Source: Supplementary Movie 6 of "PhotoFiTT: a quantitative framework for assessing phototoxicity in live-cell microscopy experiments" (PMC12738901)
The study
The authors use cell rounding, division, cell size and overall activity, followed in brightfield, to measure how fluorescence excitation light affects cultured adherent mammalian cells.

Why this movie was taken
It applies the assay to a live-imaging situation with a fluorescent dye present. Cells (probably CHO, the paper's main line; not stated for this movie) were held at G2/M with the CDK1 inhibitor RO-3306. Stained cells received MitoTracker Red CMXRos (excitation 579 nm) or Green FM (490 nm), which label mitochondria. The protocol gives 475 nm light every 4 min over 20 min (0.6 J/cm² total), then the inhibitor is washed out and cells are filmed in transmitted light only. Three panels, left to right: unlabelled, Red CMXRos, Green FM. The dye labels sit on teal bands, the unlabelled one on grey; teal may mark 475 nm exposure, but this is unsure. The first and last frames are greyscale brightfield. The clock runs 00:00 to 08:00, probably hours:minutes. Scale bar length is not stated.

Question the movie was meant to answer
How do cells in each of the three conditions behave over the hours after release from the inhibitor, and do the conditions differ?

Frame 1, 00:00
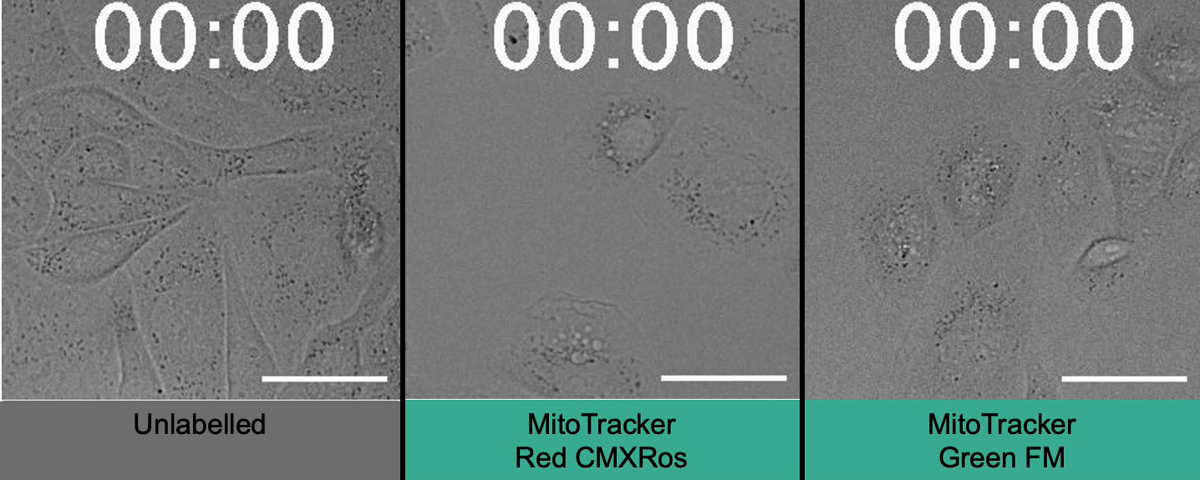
These adherent cells are poised at the G2/M boundary. RO-3306 blocks CDK1, the kinase that with cyclin B drives chromosome condensation, nuclear envelope breakdown and loosening of adhesions. After washout, CDK1 can reactivate, and a healthy cell would be expected to round up by building cortical tension and internal pressure, divide, and spread again as two daughters. The experiment asks whether dye plus light disturbs that sequence. MitoTrackers concentrate in mitochondria, where an excited dye can generate reactive oxygen species. Green FM absorbs strongly near 475 nm and Red CMXRos only weakly, so Green FM might be expected to sensitise more, though uptake and dye chemistry also matter.

For now, cells in all three conditions look like interphase cells: flat, spread and low in contrast, with none clearly rounded for mitosis. Granules, probably lysosomes, lipid droplets and other organelles, cluster around nuclear regions; brightfield does not identify the mitochondria. Unlabelled cells form a crowded, touching sheet, while the stained cells are sparser. One Red CMXRos cell holds pale, vacuole-like bodies. One small Green FM cell shows a compact, spindle-shaped outline, although granules lying just outside it suggest that a thinner part of the cell is still spread. Either could reflect stress, but a single frame cannot separate that from ordinary variation, and the density difference may itself affect behaviour.

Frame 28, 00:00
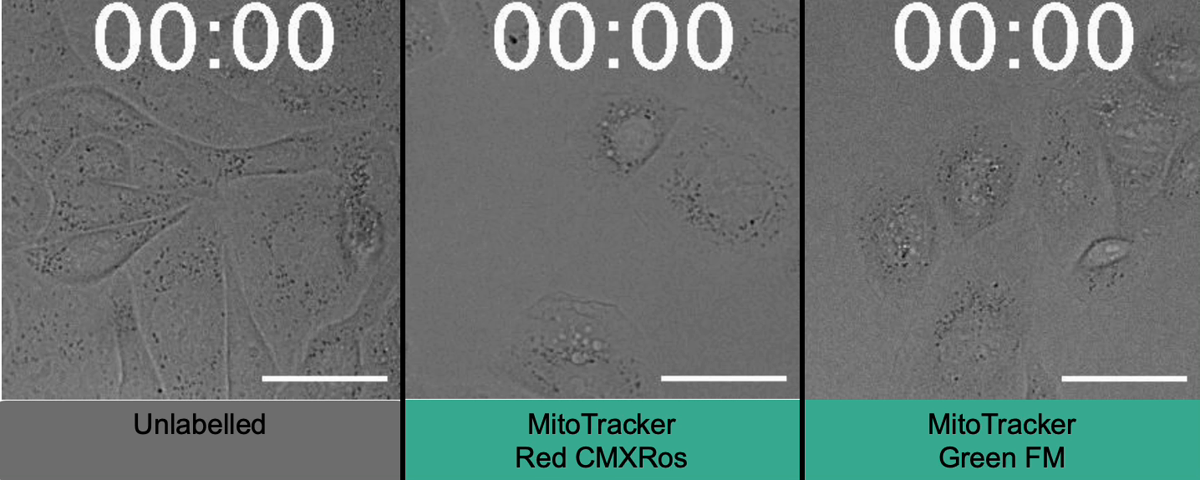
The cells have not changed, and the clock still reads 00:00, so this is almost certainly the starting image held on screen. Lysosomes and other granules in living cells normally shift within seconds to minutes, carried by motors along microtubules or jostled by the cytoplasm. Here every granule keeps its place, even the loose clusters around the nuclei of the unlabelled cells, which fits no time having passed rather than cells that have stopped moving.

The stillness therefore says nothing about CDK1 recovery or about damage from dye and light. Likewise, the unchanged vacuole-like bodies in the Red CMXRos cell and the compact Green FM cell cannot be counted as stable; whether they are stressed remains open until the clock advances.

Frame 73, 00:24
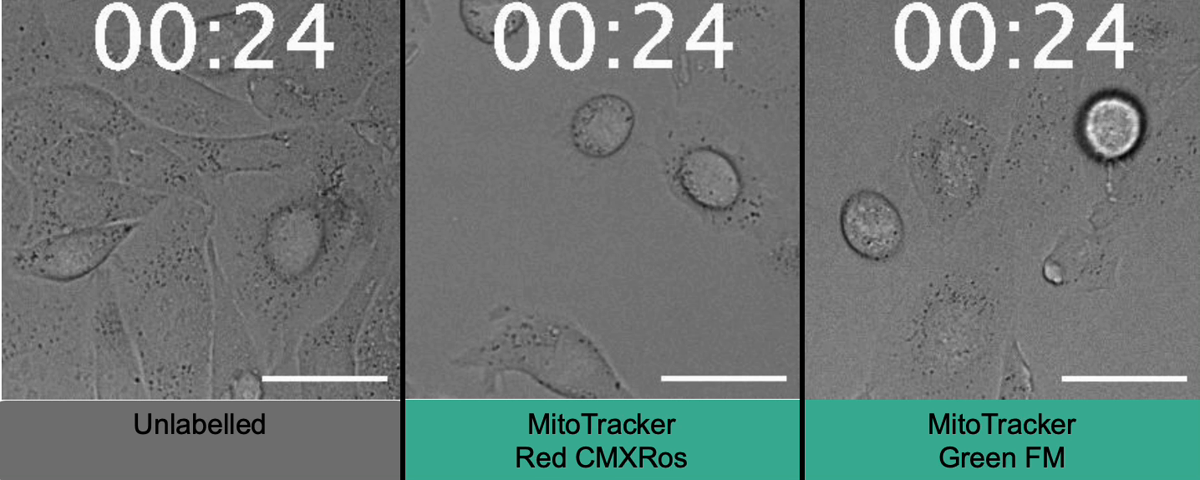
CDK1 has probably reactivated, because cells in all three conditions are now rounding, as expected on mitotic entry. In Red CMXRos, one cell draws in its margin over the first 12 minutes and is nearly round by 00:16; its neighbour follows by 00:20, leaving a thin granular fringe still spread. A Green FM cell and at least one unlabelled cell become smooth ovals by 00:24. Loosened adhesions and a tensed actomyosin cortex would produce this shape. Chromosomes are not resolved, so mitosis is inferred, and these few cells show no clear delay with dye.

Another Green FM cell differs: still spread at 00:16, it is a teardrop by 00:20 and a bright-rimmed sphere by 00:24, tethered by a thin strand. It stands taller and has largely detached, through either abrupt mitotic rounding or stress-driven contraction.

The compact Green FM cell re-spread within 4 minutes and ruffled, so its initial shape was not lasting collapse, though a bright bulge now forms at its edge. The vacuole-bearing Red cell stays flat and elongates, its pale bodies less distinct.

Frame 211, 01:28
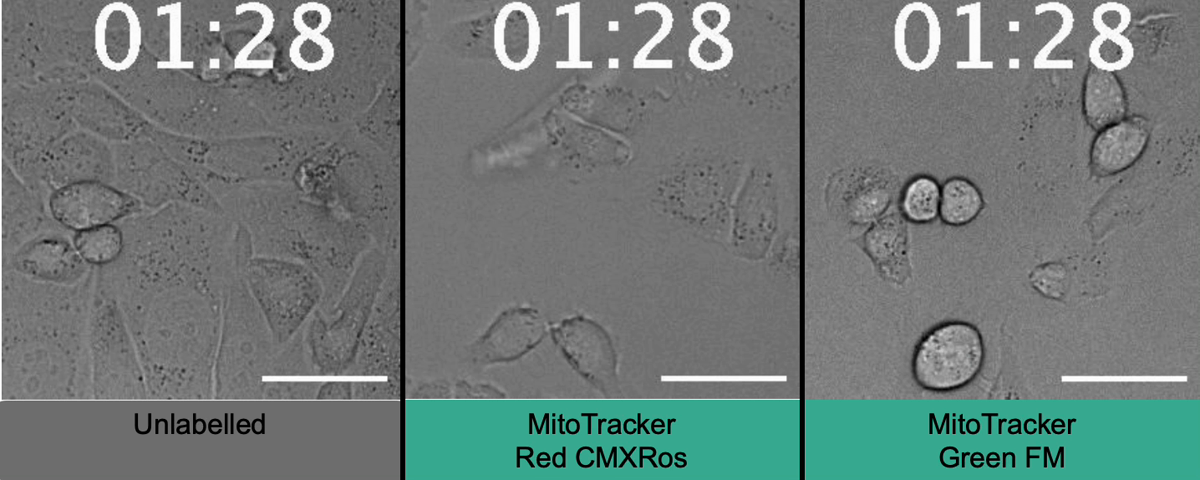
Cells in all three conditions now complete mitosis, so cyclin B must be destroyed and CDK1 switched off again after its rise. In known mitoses, that fall lets RhoA drive an actomyosin ring that pinches the cell, while adhesions rebuild. The first furrows appear in cells at the upper edge, in Red CMXRos by 00:36 and in the unlabelled sheet by 00:40. The two early Red CMXRos cells and one Green FM cell follow between 00:48 and 00:56, and three more unlabelled cells between 01:04 and 01:16. The Red daughters flatten within about 10 minutes.

The bright Green FM sphere splits by 01:12 and its daughters are elongating, so its contraction was mitotic rounding. A neighbour goes from flat to round between 00:32 and 00:44, then furrows by 01:20. The vacuole-bearing Red cell furrows at 01:20 without ever becoming a full sphere; a thin bridge still joins the daughters at 01:28.

Rounding to furrowing takes roughly 15–50 minutes, with the three conditions overlapping, so dye shows no clear delay in these few cells. One Green FM cell, round since about 01:00, is still undivided. From 01:16 to 01:24 its interior holds a bright, branched, roughly three-armed band, probably chromosomes; a multipolar or tilted plate could produce this. The compact Green FM cell keeps ruffling undivided.

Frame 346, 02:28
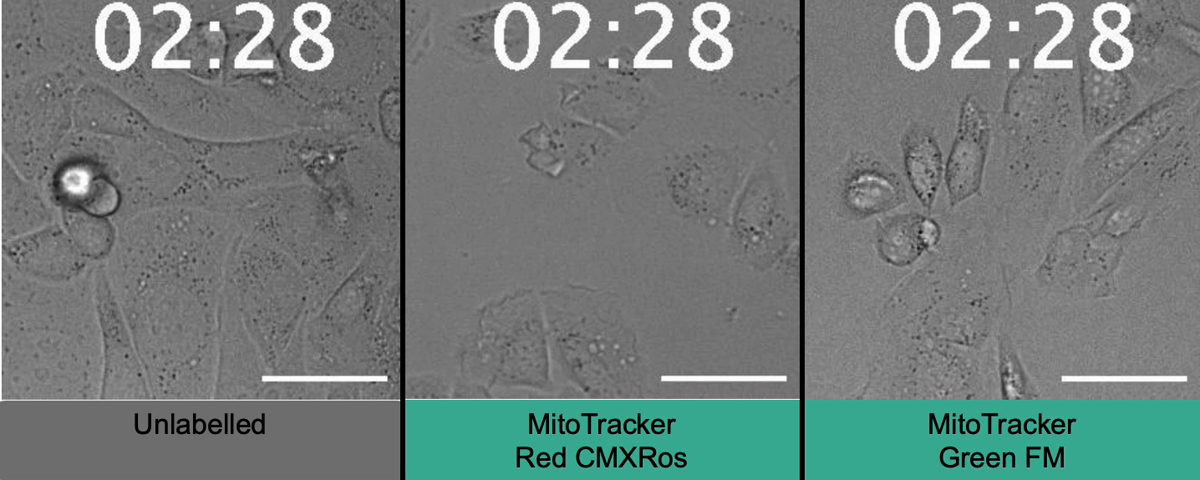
The cells are mostly leaving mitosis and rebuilding their adhesions, while one late unlabelled cell runs the whole sequence. It rounds from a teardrop by 01:36, and a straight band crosses it until about 02:00, probably the metaphase plate. It divides between 02:08 and 02:16, about 35 minutes after becoming round. One daughter still stands above the sheet at 02:28, out of focus over its sister, perhaps because neighbours leave little room to spread. A pair born earlier at the upper edge, partly hidden by the clock, also looks contracted and bright, so poor spreading in this sheet is not confined to one cell.

The round Green FM cell enters anaphase: its bright material, probably chromosomes, parts into two masses by 01:32, and two daughters have formed by 01:36 and flattened by 01:48. If its branched plate was multipolar, it was resolved into a two-way division. In the adjacent pair, one sister spreads by 01:48 but the other stays round until about 02:00, so even sisters re-adhere at different speeds. The vacuole-bearing Red CMXRos cell's daughters spread widely, and pale bodies are visible again.

One upper Red daughter repeatedly raises a bright fold or bulge at one edge while its granular body stays spread, and the small Green FM cell does the same, still undivided. This fits actin-driven edges that fold back or blebs, with no sign of death. Dye still causes no clear delay here.

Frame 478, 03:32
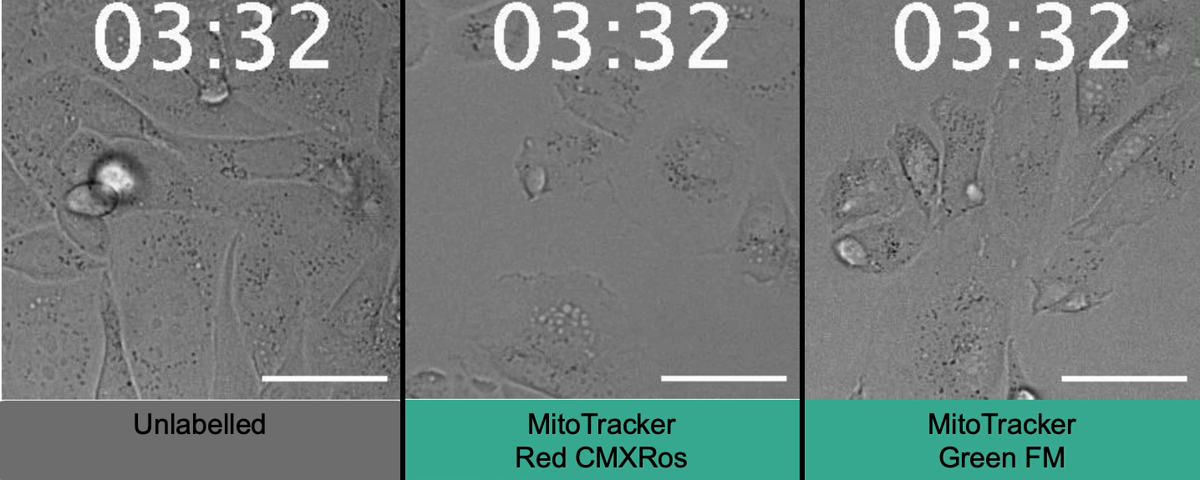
The cells are mostly back in interphase, with adhesion and motility replacing division. The four small Green FM cells, daughters of two earlier divisions, flatten and broaden, while bright folds or bulges come and go at their edges, fitting actin-driven ruffling or blebbing rather than progressive death. A spindle-shaped Green FM cell at the lower edge behaves more violently: it contracts and swells into bright, rounded bulges between 02:40 and 03:08, subsides by 03:12, and swells again at 03:24 without visible daughters. The neighbouring Red CMXRos pair crawls apart, and one cell spreads widely around its granules.

The vacuole-bearing Red pair may not have stayed divided. The line between the two shortens from 02:40 and is gone by 03:00, leaving what looks like one broad cell with pale bodies clustered centrally. A regressed furrow would make it binucleate; daughters sliding over each other could look similar, and nuclei are not resolved. One case cannot implicate the dye.

In the unlabelled sheet, the raised daughter is still round over an hour after division and shifts across its sister, which only becomes oval to pointed. Slow re-adhesion therefore occurs without dye, perhaps because of crowding.

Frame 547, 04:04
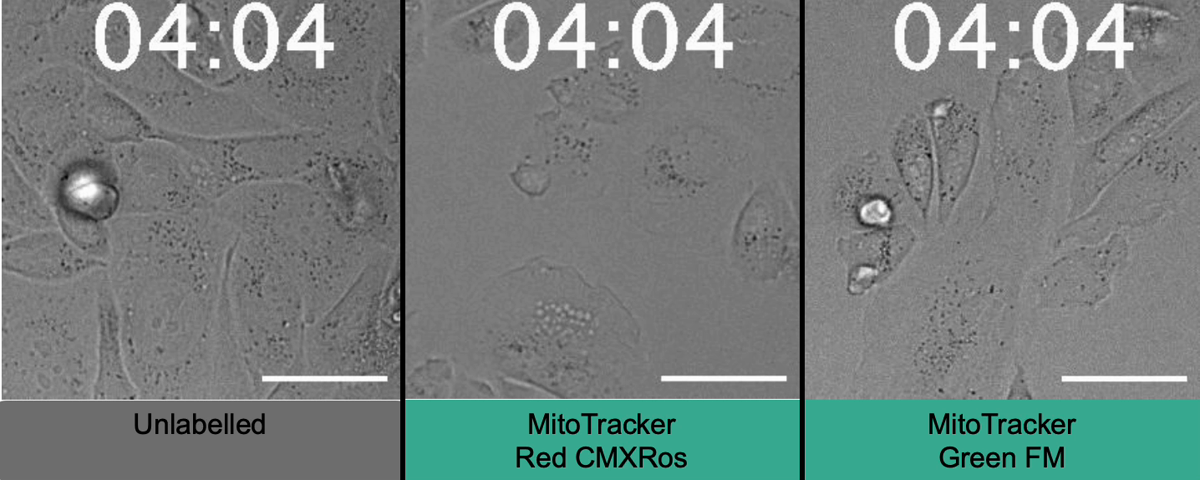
The cells stay in interphase, with no new mitotic rounding or division; what changes is the balance between protrusion and retraction at their edges. In Green FM, the compact cell carries a bright, oval bulge at its edge around 03:36 and again at 03:52, with its granules still spread beside it, and lies broad and flat by 04:04 without having divided. Its repeated recovery argues against progressive collapse. Among the four small cells, bright folds or bulges vanish and reappear elsewhere within 4–12 minutes, as expected if actin-driven edges fail to adhere and fold back, or if the cortex blebs. The bright, rounded body on one of them at 04:04 resembles others that came and went, for example at 03:16. The lower-edge cell that swelled earlier now lies low.

The vacuole-bearing Red CMXRos cell extends a broad, probably lamellipodial, edge around one central cluster of pale bodies. No boundary reappears between the former daughters, but the dark granules now form two neighbouring clusters, which would fit two nuclei in one cell or two overlapping cells. Binucleation remains unproven. The upper Red pair keep ruffling.

The raised unlabelled daughter moves almost directly over its sister, still round more than 100 minutes after division. This failure to spread occurs without dye.

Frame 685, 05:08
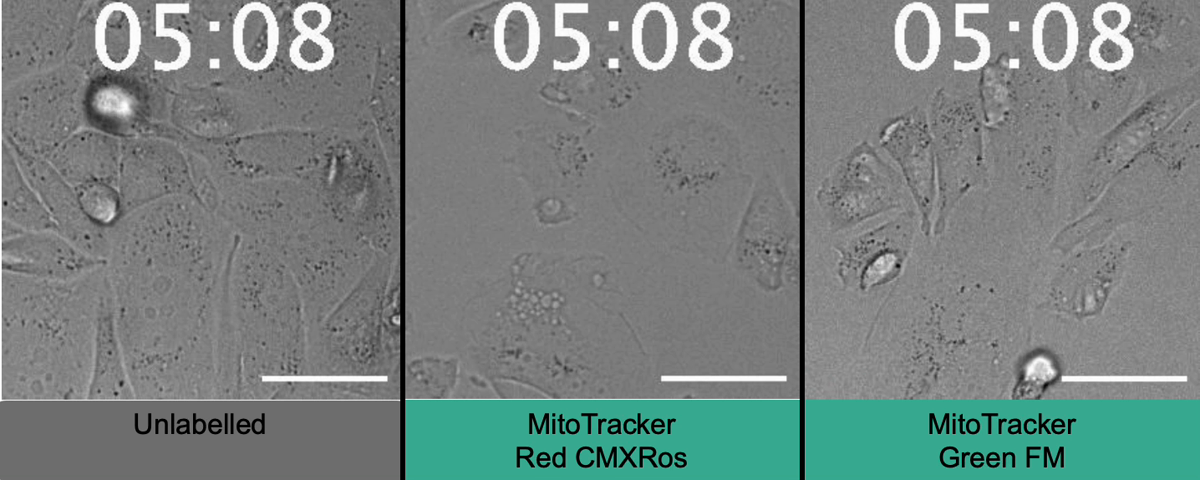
Mitotic entry is not synchronous: an unlabelled cell divides more than four hours into the recording. It narrows into a smooth spindle shape by 04:16, shows a faint band from about 04:28 to 04:36 that could be a metaphase plate, and by 04:44 is two lobes joined by a narrow neck, as expected of cytokinesis. The daughters flatten within about 12 minutes, although the cell never became a full sphere. It may have recovered CDK1 activity slowly, or been at an earlier stage when released.

The raised unlabelled daughter leaves its sister by 04:40 but remains round at 05:08, nearly three hours after division. The sister has itself become small and round, so both daughters of that division fail to stay spread; the new daughters' rapid spreading weakens crowding as the sole explanation. From about 04:16 a grainy, out-of-focus layer also passes over the sheet between them, perhaps an overlying cell.

In Green FM, the bright body disappears by 04:08 and similar ones come and go, favouring transient ruffles or blebs. The compact cell raises one edge bulge at 04:12 and is flat again by 04:16. The lower-edge cell swells a second time, bright and rounded from about 04:44 to 05:08; because it recovered from a similar episode, repeated contraction or blebbing fits better than mitosis. The vacuole-bearing Red cell redistributes its pale bodies, without dividing.

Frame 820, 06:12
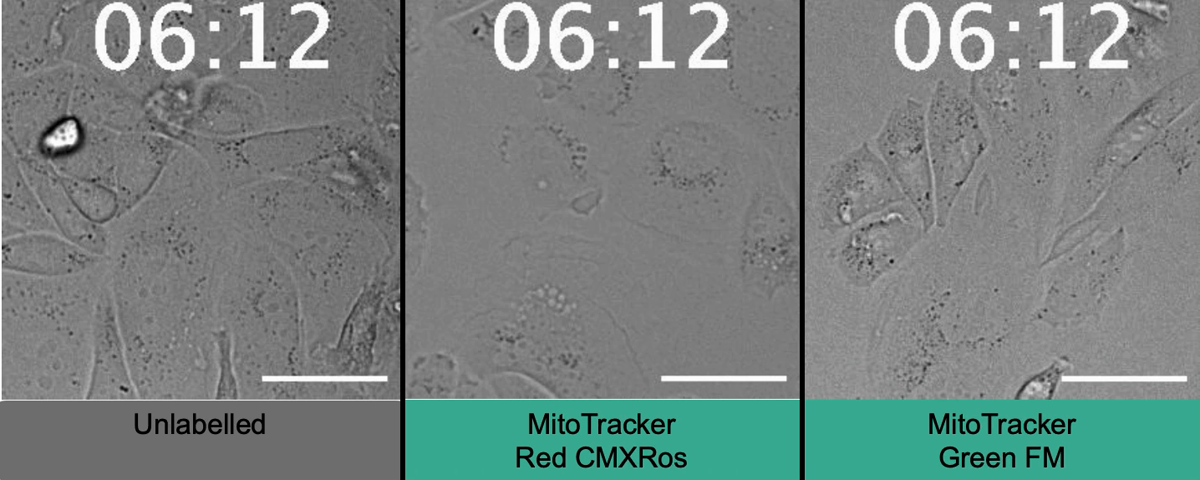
The unlabelled cells now provide the clearest sign of failing health, in the condition without dye. The raised daughter never re-adheres: it drifts across its neighbours and, from about 05:28, shrinks from a round cell into a compact, angular, highly refractile body whose outline is roughly a third smaller by 06:08. Such shrinkage fits apoptosis, perhaps after prolonged loss of adhesion, but without clear fragmentation or a death marker that remains a guess, and a change of focus could add to the apparent loss. The grainy, out-of-focus mass passes beside it and moves away; because grainy material was already crossing the sheet before the daughter shrank, an overlying cell fits better than debris shed from it. Its sister, still small and round at 05:16, loses its brightness and settles into a flatter oval by 06:12, so rounding here can be partly reversible.

In Green FM, the edge cell stays swollen, pushes out a bright spherical bulge at 05:28, lies low and elongated by 05:52, and swells again by 06:08. Without visible daughters, blebbing and re-spreading fit better than division. Bright folds keep moving among the small cells and at the edge of the compact cell. The vacuole-bearing Red CMXRos cell stays spread, with no mitosis evident in its field.

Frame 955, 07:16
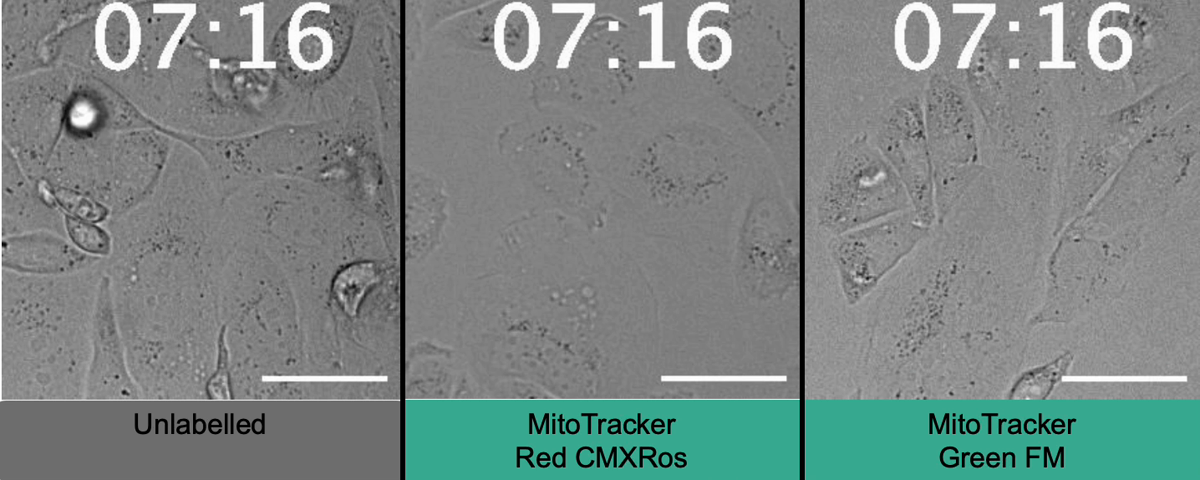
The cells remain in interphase, with no division visible in any condition, and most changes are reversible changes of edge and shape. The condensed unlabelled daughter becomes rounder but never re-spreads. It does not visibly fragment, so apoptosis stays likely but unproven. Its sister, flattest at about 06:36, draws in again to a sharp-edged spindle by 06:56, beside a neighbour that contracted in the same way from about 06:20. The grainy mass drifts farther away while holding together, as an overlying cell or loosely attached material might.

A spindle-shaped unlabelled cell shortens from about 06:52 into a compact body with a bright rim by 07:16, and at the upper edge another begins to draw in to an oval by 07:12. Actomyosin contraction could explain all of these; late mitotic entry remains possible for the last two. Another unlabelled cell shows a row of pale, vacuole-like bodies, most numerous between about 06:30 and 06:56 and fewer by 07:16, so such bodies do not require dye.

In Green FM, the edge cell balloons at 06:44 yet flattens within about 8 minutes, bulges again at 06:56–07:00 and recovers by 07:08, which favours repeated blebbing over mitosis. The vacuole-bearing Red CMXRos cell stays spread.

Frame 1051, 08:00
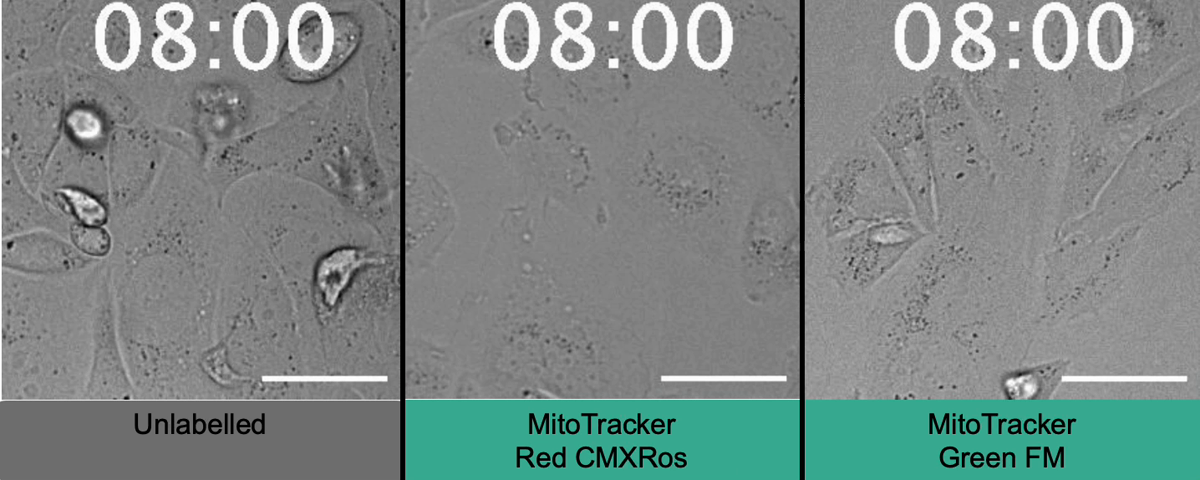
The cells end the recording mostly in interphase, still remodelling their edges, with no new division. In the unlabelled sheet, the grainy mass reverses its drift, tapers, then gathers up with a narrow process by 08:00. That favours a living, motile cell above the sheet over shed material. The condensed daughter stays compact, and its sister sharpens into a bright, pointed body by 07:56, so neither daughter of that division ends well spread. The cell with the bright rim turns angular without dividing, so contraction or stress now fits better than late mitosis. A cell at the upper edge becomes a sharp-rimmed oval by 07:24 and remains undivided more than half an hour later, so late mitotic entry is possible there.

In Green FM, the edge cell bulges by 07:28, subsides by 07:40 and bulges again by 08:00, supporting repeated blebbing. The Red CMXRos cell's pale bodies scatter and become fewer.

Over eight hours, these few stained cells round, divide and mostly re-spread without clear delay, while the likeliest death is unlabelled. Differing density, small numbers and uncertain exposure of the control prevent ruling out subtler phototoxicity.

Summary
RO-3306 held these cells at G2/M by blocking CDK1. After washout, CDK1 presumably reactivated, drove cortical tension and loosened adhesions, then fell so that cells could divide and re-spread. Brightfield shows mainly the shape changes; CDK1 activity is inferred, and chromosomes show only as faint bands in a few cells. Flat at 00:00, cells in all three conditions were rounding by 00:24. Furrows ran from about 00:36 to 01:32 in the stained cells, and from about 00:40 to 02:12 in the unlabelled sheet, roughly 15–50 minutes after rounding in each. One unlabelled cell divided as late as 04:44, so release was not fully synchronous. Most daughters flattened within minutes to tens of minutes, then ruffled, crawled and spread through 08:00. Exceptions were the two unlabelled daughters of the 02:12 division, one of which condensed from about 05:28, a Red CMXRos pair that may have re-fused by 03:00, and a Green FM edge cell that swelled repeatedly from about 02:40. Several unlabelled cells were again contracted or rounded at 08:00.

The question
Partly answered. Cells in all three conditions round, divide and mostly re-spread, and I see no clear delay or excess death with either dye. Frames 00:24 to 01:36 show entry and division, 03:32 shows re-spreading, and 06:12 and 08:00 show the likeliest dying cell in the unlabelled sheet. The stained cells show possible abnormalities (Red CMXRos, 03:00 onward; Green FM branched chromosome band, 01:16–01:24, and swelling edge cell, 02:40 onward), but only one cell each. A handful of cells per condition, unequal density, uncertain light exposure of the control and no dye-without-light panel mean that modest delays or dye-specific phototoxicity cannot be excluded.

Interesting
First, the vacuole-bearing Red CMXRos cell was nearly split at 01:28, yet one broad cell appears by 03:32. Its furrow may have regressed, leaving it binucleate; overlapping daughters are possible, and two later granule clusters fit either. Confidence is moderate. Labelled histone and membrane, with dye-only and light-only controls, would decide.

Second, both unlabelled daughters of the 02:12 division failed to stay spread: one never re-adhered and became a compact, refractile body by 06:12, while its sister rounded, partly flattened and contracted again. Loss of adhesion could have triggered apoptosis (anoikis) in the first, but a shared fate also points to an inherited mitotic error or local crowding. Failure to spread is certain, death likely, cause unknown. A caspase reporter, chromosome imaging and sparse versus crowded plating would separate these.

Third, one Green FM cell held a three-armed bright band before dividing in two at 01:32. A multipolar spindle focused into a bipolar one, known in other cells (PMC10602348), could do this; a tilted plate could too. Confidence is low. Labelled chromosomes and spindle poles would decide.

Fourth, the Green FM edge cell swelled and subsided repeatedly between 02:40 and 08:00 without visible daughters. Blebbing from weak membrane–cortex attachment or high contractility fits; stress from dye and light is only a guess. Actin and membrane markers, myosin inhibition and a mitochondrial ROS sensor would test it.

